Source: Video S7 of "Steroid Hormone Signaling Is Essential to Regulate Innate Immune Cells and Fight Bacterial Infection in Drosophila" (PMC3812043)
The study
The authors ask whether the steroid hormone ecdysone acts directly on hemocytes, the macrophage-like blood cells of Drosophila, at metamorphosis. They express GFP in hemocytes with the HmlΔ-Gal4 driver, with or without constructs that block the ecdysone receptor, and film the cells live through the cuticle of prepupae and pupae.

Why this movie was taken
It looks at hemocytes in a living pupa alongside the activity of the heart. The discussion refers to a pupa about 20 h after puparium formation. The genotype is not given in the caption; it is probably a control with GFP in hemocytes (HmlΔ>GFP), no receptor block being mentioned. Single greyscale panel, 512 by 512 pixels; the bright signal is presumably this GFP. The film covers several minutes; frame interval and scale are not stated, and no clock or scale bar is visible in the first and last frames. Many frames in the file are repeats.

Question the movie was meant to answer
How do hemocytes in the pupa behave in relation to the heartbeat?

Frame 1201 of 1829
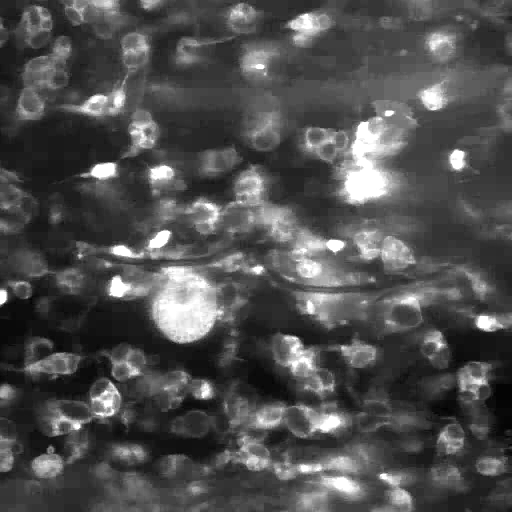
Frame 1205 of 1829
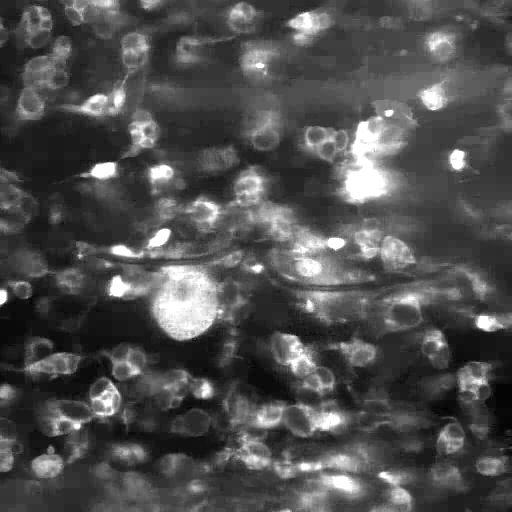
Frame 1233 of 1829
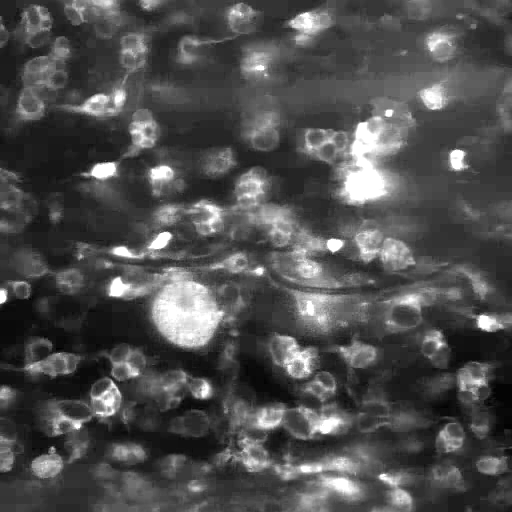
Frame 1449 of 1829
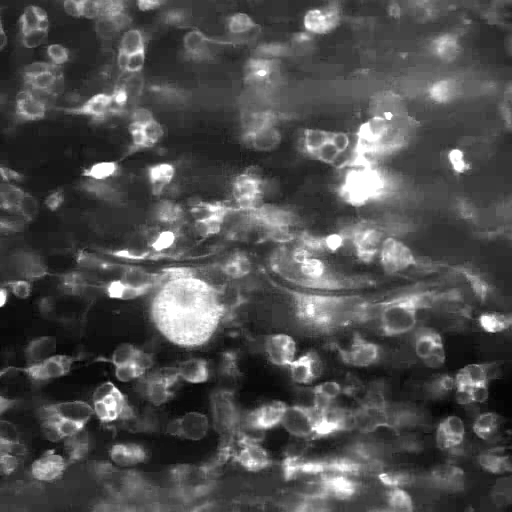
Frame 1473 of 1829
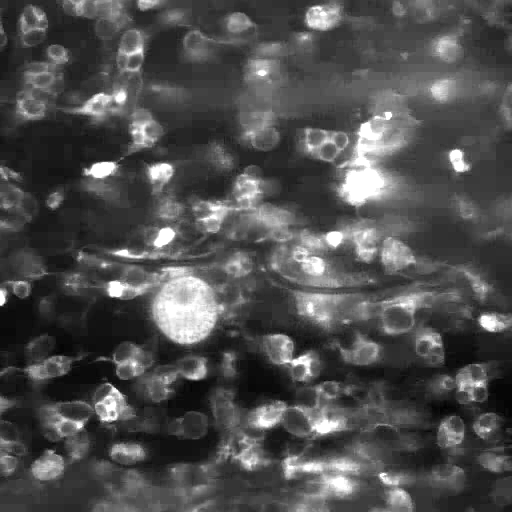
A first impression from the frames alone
A compact hemocyte flattens into a thin bright line along the dark strand. Seen: this cell is a compact bright oval until about 1150. It elongates along the strand by 1233-1358 and is a thin bright line following the strand by 1515-1829. Its bright neighbour stays compact and rounds up again. Inference: the hemocyte may be spreading or wrapping onto the strand, possibly a trachea or a heart-associated structure, to anchor itself, clear it or deposit matrix. Hemocytes are known to secrete basement membrane components, but nothing here shows secretion. The notes call nearby cells passively deformed, whereas this change is slow, lasting and continues through rests.

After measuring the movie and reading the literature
A blood cell thins against a dark strand
In one live fly pupa, one bright blood cell puts out a short foot beside a dark strand and then thins to a fading line, and a single imaged plane cannot tell ordinary spreading from a cell sinking out of view.

What could not be tested comes first. The film is one optical plane with no strand marker, so it cannot decide between a cell that spreads and a cell that sinks, nor say what the strand is. The one control that could be run, counting how other cells look as they fade, came out mixed.

The film shows pupal hemocytes among tissues that twitch in bouts. One bright hemocyte, 1 cell in 1 movie, sits beside a dark strand. From about frame 1100 a short foot advances along the strand side, the rear draws in, and the body thins to a line. The same object can be followed throughout. It thins at 4 of 4 thresholds and in 3 of 3 rests between bouts, so the heartbeat does not simply squash it.

The original account needs correcting. Lengthening depends on the threshold and does not last; at the middle threshold the cell goes from 27 to 37 px and back to 25. Meanwhile 61% of its in-plane light disappears, far more than the image mean loses, and the cell had already dimmed and recovered once. The late 'thin line' is therefore at least partly a cell no longer in the plane.

Is that all it is? Among objects that halve in area, 19, 21 and 17 at three thresholds, this cell's rise in axis ratio ranks third, first and third. Well-outlined round cells shrink evenly as they fade, but several other objects narrow as well, so narrowing alone is not proof of spreading. In favour of a real move are the early foot and the light that gathers beside the strand until about frame 1620. I put ordinary spreading or crawling, mixed with depth movement, at about 50%, and exit of a sloping cell at about 40%.

The neighbour brightens as this cell dims, but only after frame 1000. Both are clipped at white and the bridge between them is no brighter than before, so transfer is not claimed. Wrapping, anchoring, clearance and matrix deposition are untested.

If the cell does spread, it is in character. The source paper cites this film for slow active migration on tissues and shows broad lamellae in control cells; its Figure 2 and Figure S1 add phagocytosis and size, not this event. Another paper shows that pupal hemocytes spread and need integrins to migrate. What is left as new is one cell along one unidentified strand. A z-stack with a strand marker would settle it.

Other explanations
1. A sloping or elongated cell leaving the focal plane, with little or no active spreading (about 40%). For: 61% light loss; other objects narrow as they halve: (248,459) AR 1.3 to 3.3, length x1.00 (th 170); (338,464) 1.3 to 2.5, length x0.98 (th 190); (365,340) 1.4 to 2.9, length x0.95 (th 170); the dark strand core fills in late (profile minimum about 57 to about 70). Against: well-outlined round cells shrink evenly on fading: (431,100) length x0.69, width x0.73, solidity 0.95; (111,462) x0.68, x0.71, 0.96 (th 170); (118,287) x0.72, x0.65, 0.89 (th 190); the foot comes out early.
2. Squeezing by an unlabelled round body (about 7%). For: concave upper face and dark rounded area at 1305-1421. Against: no followable outline, no rebound. Untested.
3. Passage of content to the bright neighbour, or both one cell (about 3%). For: after frame 1000 rho -0.85 with sum 114-132k; all-film rho -0.75. Against: rho +0.15 before 1000; difference correlation -0.26, close to that of an unconnected pair (-0.18); both clipped; bridge no brighter than at 337-523.
4. Bleaching, drift, compression or object swap: rejected.

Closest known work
PMC3812043 (source, opened in passages): nearest; same film, active migration and spread of pupal hemocytes. Differs: no single cell flattening on a strand.
PMC3744071 Biol Open 2013 (opened, passages): dorsal hemocytes along the dorsal vessel acquire a spread shape with lamellipodium-like structures by 2 h APF and need integrins to migrate. Same: spreading, adhesive pupal hemocytes. Differs: earlier stage, epithelium, no strand.
PMC3863427 Biol Open 2013 (opened, passages): spindle/polarised hemocytes at 2 h APF, vacuolated at 24 h.
PMC6101747 (opened, passages): lamellipodia of pupal hemocytes at wounds.
PMC10958205 (opened): moving collagen IV puncta, thought to be hemocytes or fat body; bears only on the untested matrix idea.
PMC12393715 (opened): hemocytes moving in a cell-to-cell manner during muscle breakdown.
PMC10560556 (opened) and PMC10549192 (opened): nothing relevant found for the words searched.
Left as new: only the sight of one such cell lying along one unidentified strand.

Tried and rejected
Tracked a wrong bright cell first, discarded as target. Transfer to the neighbour: not supported. Heartbeat squashing: thinning also in rests. Claim that fading cells shrink evenly while this one does not: too strong when counted; kept only for well-outlined round cells. The first-pass control list used fixed boxes: (303,27) 412 to 68 was mostly a cell sliding out of its box (tracked 530 to 403 px), so it is dropped; several a check tracks merged with neighbours and are not used. S1/S2 shape tracking uninformative: AR>2 in 7 of 60 and 7 of 63 tracks, with scale-bar-like outliers.

